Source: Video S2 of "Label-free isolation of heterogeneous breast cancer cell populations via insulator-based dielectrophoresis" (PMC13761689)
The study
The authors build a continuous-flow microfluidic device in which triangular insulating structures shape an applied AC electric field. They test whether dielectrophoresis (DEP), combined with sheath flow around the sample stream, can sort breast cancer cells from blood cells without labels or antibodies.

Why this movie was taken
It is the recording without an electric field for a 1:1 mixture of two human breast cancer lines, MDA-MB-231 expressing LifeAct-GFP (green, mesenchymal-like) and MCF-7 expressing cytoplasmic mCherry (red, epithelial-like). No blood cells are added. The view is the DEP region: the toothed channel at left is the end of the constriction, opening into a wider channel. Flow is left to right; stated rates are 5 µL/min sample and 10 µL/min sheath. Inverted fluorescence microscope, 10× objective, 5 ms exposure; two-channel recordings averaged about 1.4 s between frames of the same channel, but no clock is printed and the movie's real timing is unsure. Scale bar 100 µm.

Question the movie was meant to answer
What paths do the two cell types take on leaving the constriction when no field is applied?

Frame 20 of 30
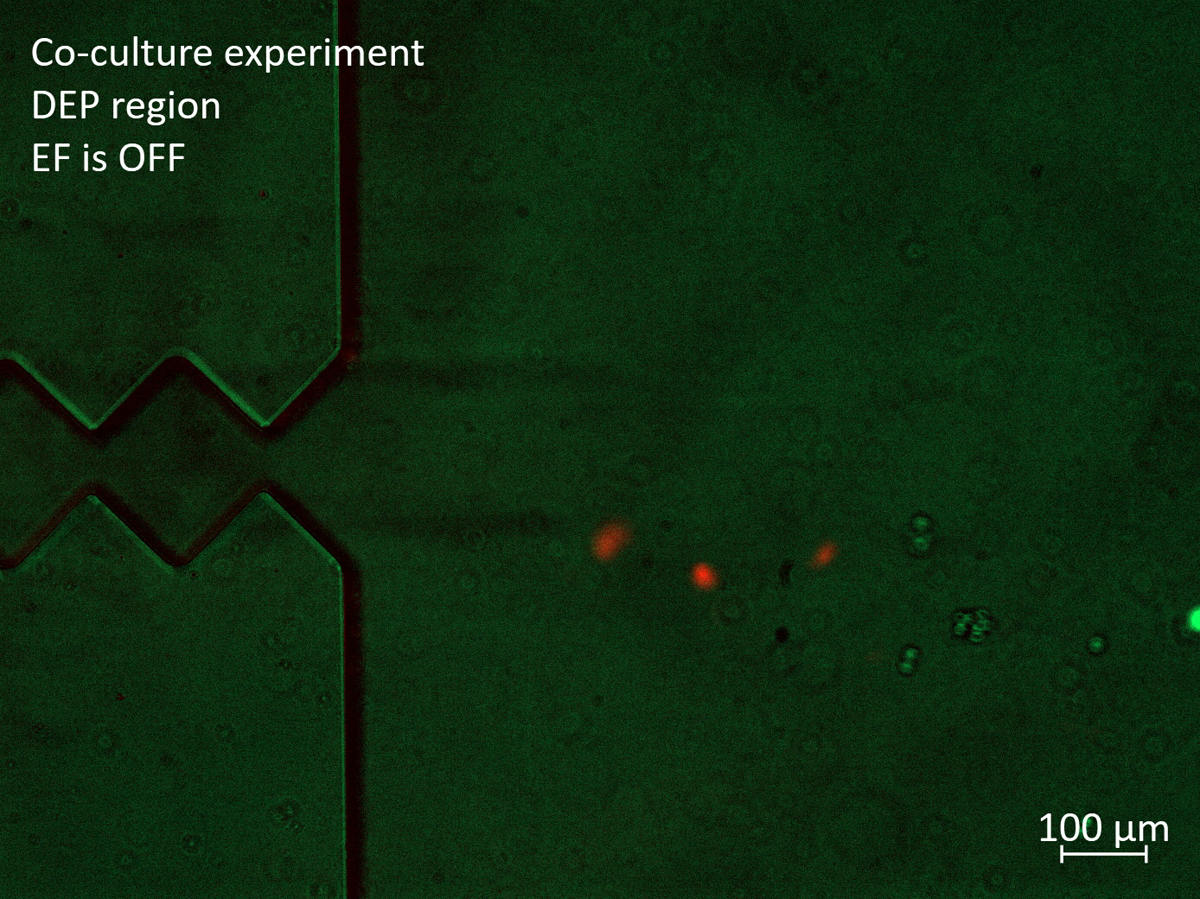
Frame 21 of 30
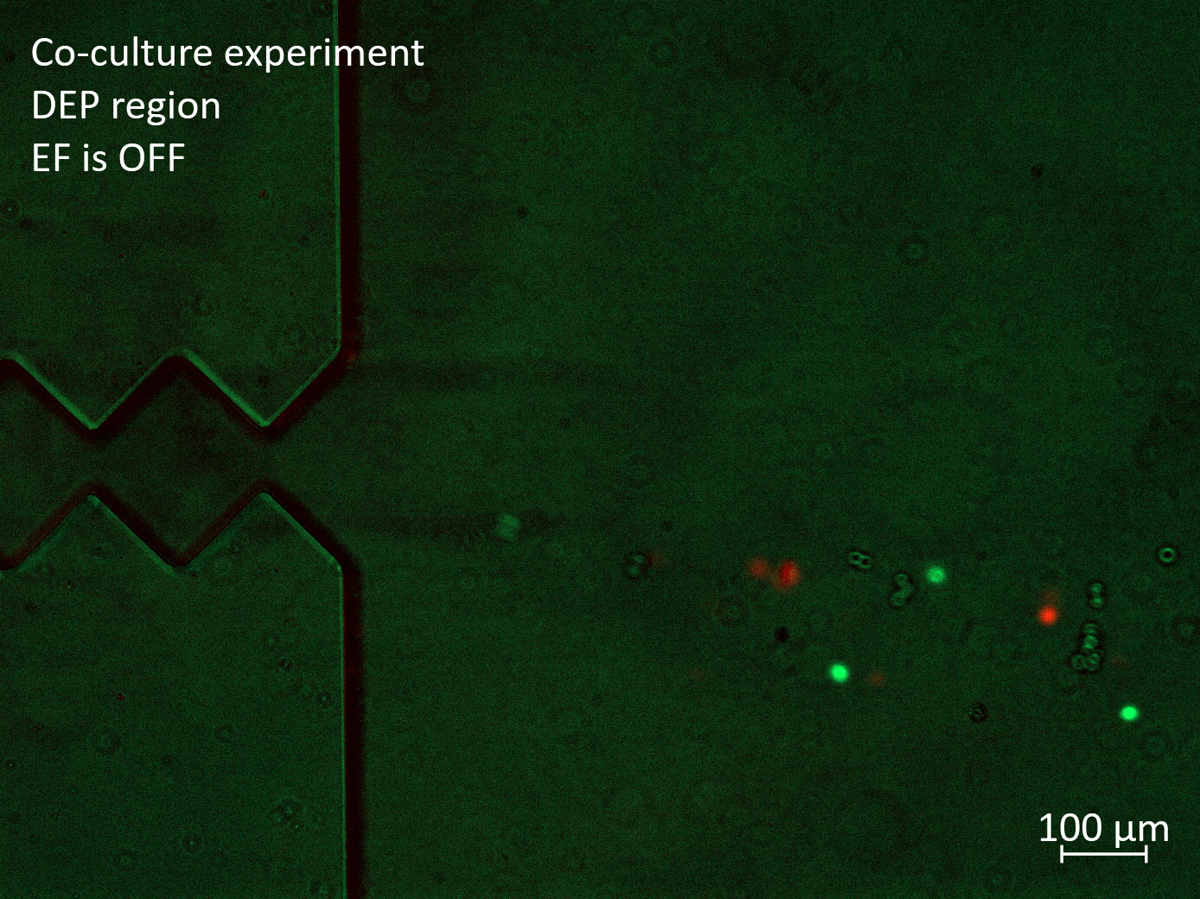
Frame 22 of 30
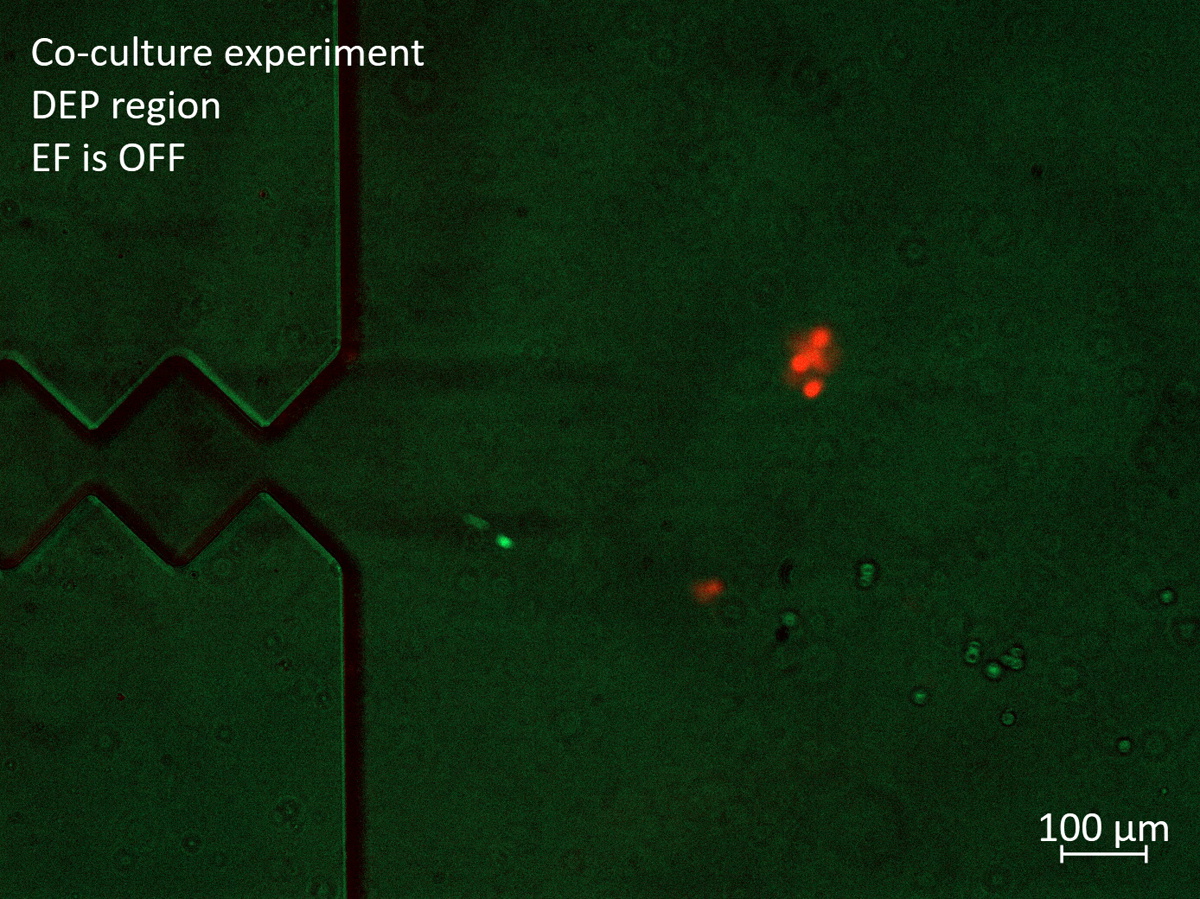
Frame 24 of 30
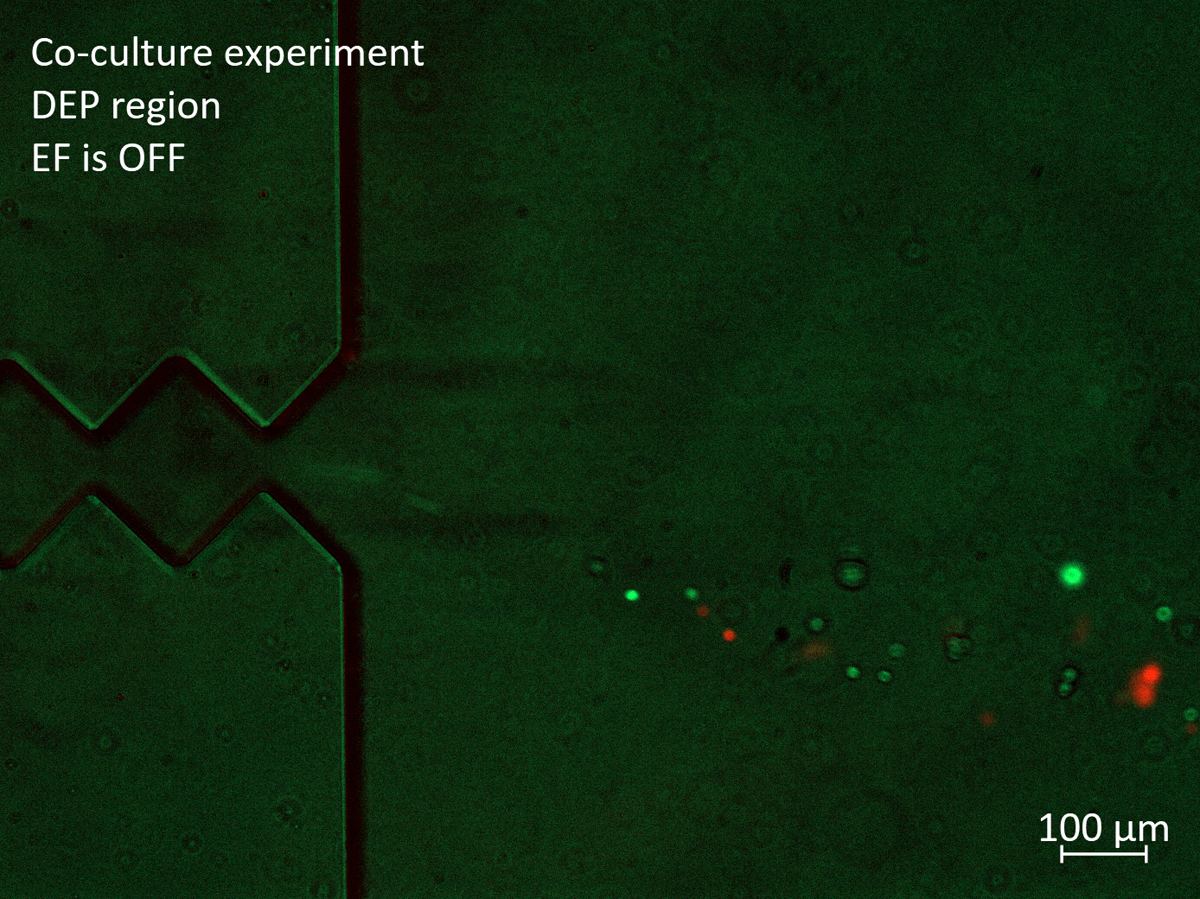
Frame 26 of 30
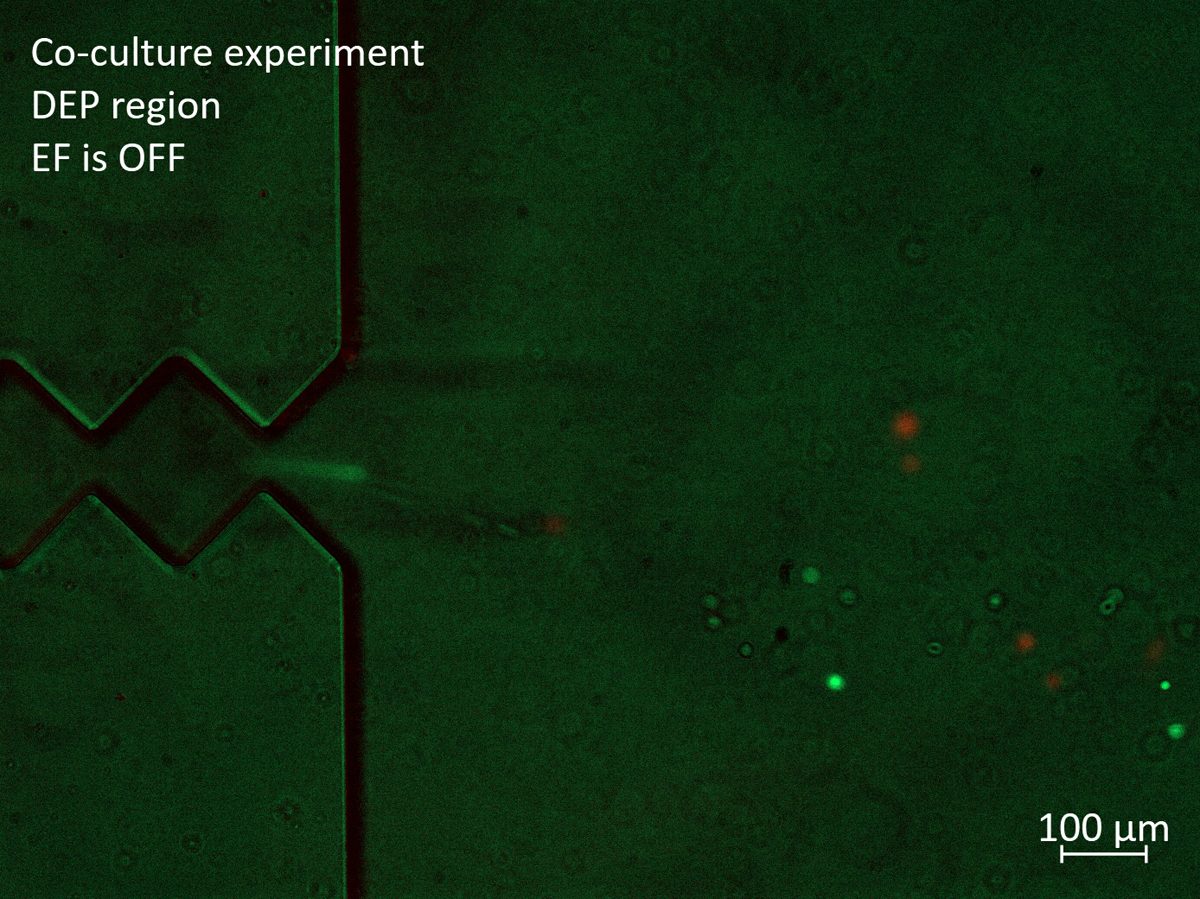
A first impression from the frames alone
A several-lobed MCF-7 cluster as large as the gap crosses to the unusual side intact. Seen: three bright mCherry lobes with blurred cells between them span roughly 60 by 85 µm, about 115 µm across the axis, while cells on the usual side in the same frame keep their lane. The last gap is about 70 µm wide. Known: MCF-7 forms strong E-cadherin contacts, and tumour-cell clusters can pass narrow channels by rearranging. Inference: the cluster may have passed lengthwise or rearranged, then left on a different streamline because contact with the near-side teeth pushed its centre across the axis. Joining after the gap or an off-centre entry could also explain it.

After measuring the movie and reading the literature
Big tumour-cell clump exits on the other side
With no electric field, one of nine large red objects, a clump of breast cancer cells, left a narrow gap on the opposite side from most cells; larger red objects tended to leave nearer the middle, but whether size pushed this clump across is untested.

The test the claim most needs came out negative. Among red objects in the lane view, 1 of 9 large ones crossed the axis against 2 of 66 smaller ones (p 0.32), and small unlabelled or green cells and pairs cross as well, one at -28 deg. The tests of cause, namely orientation, wall contact and entry position of many clusters, cannot be run on this film.

What is seen is sound. Frame 22 holds a multi-lobed MCF-7 object of about 84-89 by 54-63 µm, about 114 µm across the axis at -10 deg from the last gap, while the usual lane lies near +14 deg. It is seen in one frame only. Its lowest lobe separates at higher thresholds and may be only a neighbour. 'As large as the gap' holds loosely: 50 µm is stated, and the image gives 38-77 µm.

There is also a graded effect. In this movie larger red objects leave nearer the axis: Spearman -0.56 over 75 blobs, -0.55 without the cluster, -0.49 without all nine large objects, and -0.66 in bright ones alone. It is weak in MDA-MB-231. In the second EF-off movie, S6, the red trend is weak (-0.16, interval -0.31 to -0.01). Nine of 20 large red objects there are across, but eight of these are dim and defocused; among bright ones it is 1 of 8 against 5 of 59. S6 therefore does not confirm the crossing, and its raw green and PBMC trends are absent.

The explanation is probably ordinary. My flux mapping makes the leap only 5-7 µm inside the gap, magnified by expansion. Wall exclusion, as in pinched-flow fractionation, would move a gap-sized body towards the axis; it would not by itself carry it across. Entry scatter is nearly as likely: the paper's simulated stream fans to about 13 deg on both sides (my reading), so -10 deg is inside the designed stream, and what is unusual is the lower bias of the other cells. A bright red streak filmed in the last gap in frame 16 stayed about 9 µm below the axis, against a general rule. Intact passage is inferred from about 0.3 s travel in diverging flow, not seen.

The paper does not discuss clusters in its results or EF-off paths by size in the parts I searched; main Fig. 3 was not available. Clusters sorted by size and asymmetry, or unfolding through narrower channels, are already known. What is left is one anecdote and one movie's size trend for red cells.

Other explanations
B. Entry scatter: the cluster was already across the axis upstream, for reasons unrelated to size. About 40%. For: small cells and pairs also cross, to -28 deg; the paper's simulated centred stream fans to roughly 13 deg on both sides by my reading of Fig. S2a, so -10 deg lies inside the designed stream; negative crossing test. Against: does not explain the red size trend.
C. Unconnected cells at different depths. About 10%. For: the lowest lobe detaches at higher thresholds, blurred parts at other depths. Against: all lobes lie within about 90 µm at a bearing with no other red object.
D. Cells joined after the gap. Under 5%. Against: about 0.3 s travel in diverging flow.
E. Inertial or disturbance-flow migration. About 5%. For: gap Reynolds number about 3 by my estimate; the paper's 0.21 is not for the gap. No speed variation to test it.
F. E-cadherin dependence: untestable here.
G. Decoding or display artefact: excluded; no duplicated frames, no matching static mark.
C and D concern what the object is; A, B and E concern why it crossed, so these do not sum to 100.

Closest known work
Nearest, PMC5002493 (opened at passages): simulated asymmetric pinched-flow sorting of cells. Same: size sets the streamline in a pinched segment and so the downstream branch. Differs: single cells, smooth channel, no clusters.
PMC5446400 (opened at passages): breast cancer clusters sorted by size and asymmetry in a pillar (DLD) chip with little dissociation; in its 90 µm deep stage clusters tend to align along z. Differs: array built for it.
PMC13197843 (opened at passages): clusters cross linear capillary constrictions by unfolding, and may dissociate at bifurcations of about 5-9 µm. Differs: no lateral sorting.
Hits not opened: PMC6527678 (tumbling cells in pinched flow), PMC13118485 (DLD of microsphere clusters).
Left as new: only the setting, a red-cell size trend in one EF-off recording of a sawtooth iDEP gap, and one crossed cluster.

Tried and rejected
'Clusters cross more often than single cells': not supported, 1 of 9 vs 2 of 66, p 0.32. S6 as confirmation of large objects crossing: withdrawn, 8 of 9 crossers are dim; bright only 1 of 8 vs 5 of 59, p 0.42. In S6 partialling out peak makes every colour negative (red -0.42, green -0.29, PBMC -0.22), but dimness itself follows depth, so I do not lean on it. Green trend: weak. Linking the frame 16 streak to the frame 17 edge object: rejected, timing unsure. 'Wider than the gap': unsettled, gap reads 38-77 µm and defocus enlarges the cluster. EF-on movies as repeats: rejected, DEP drives cells to both walls.

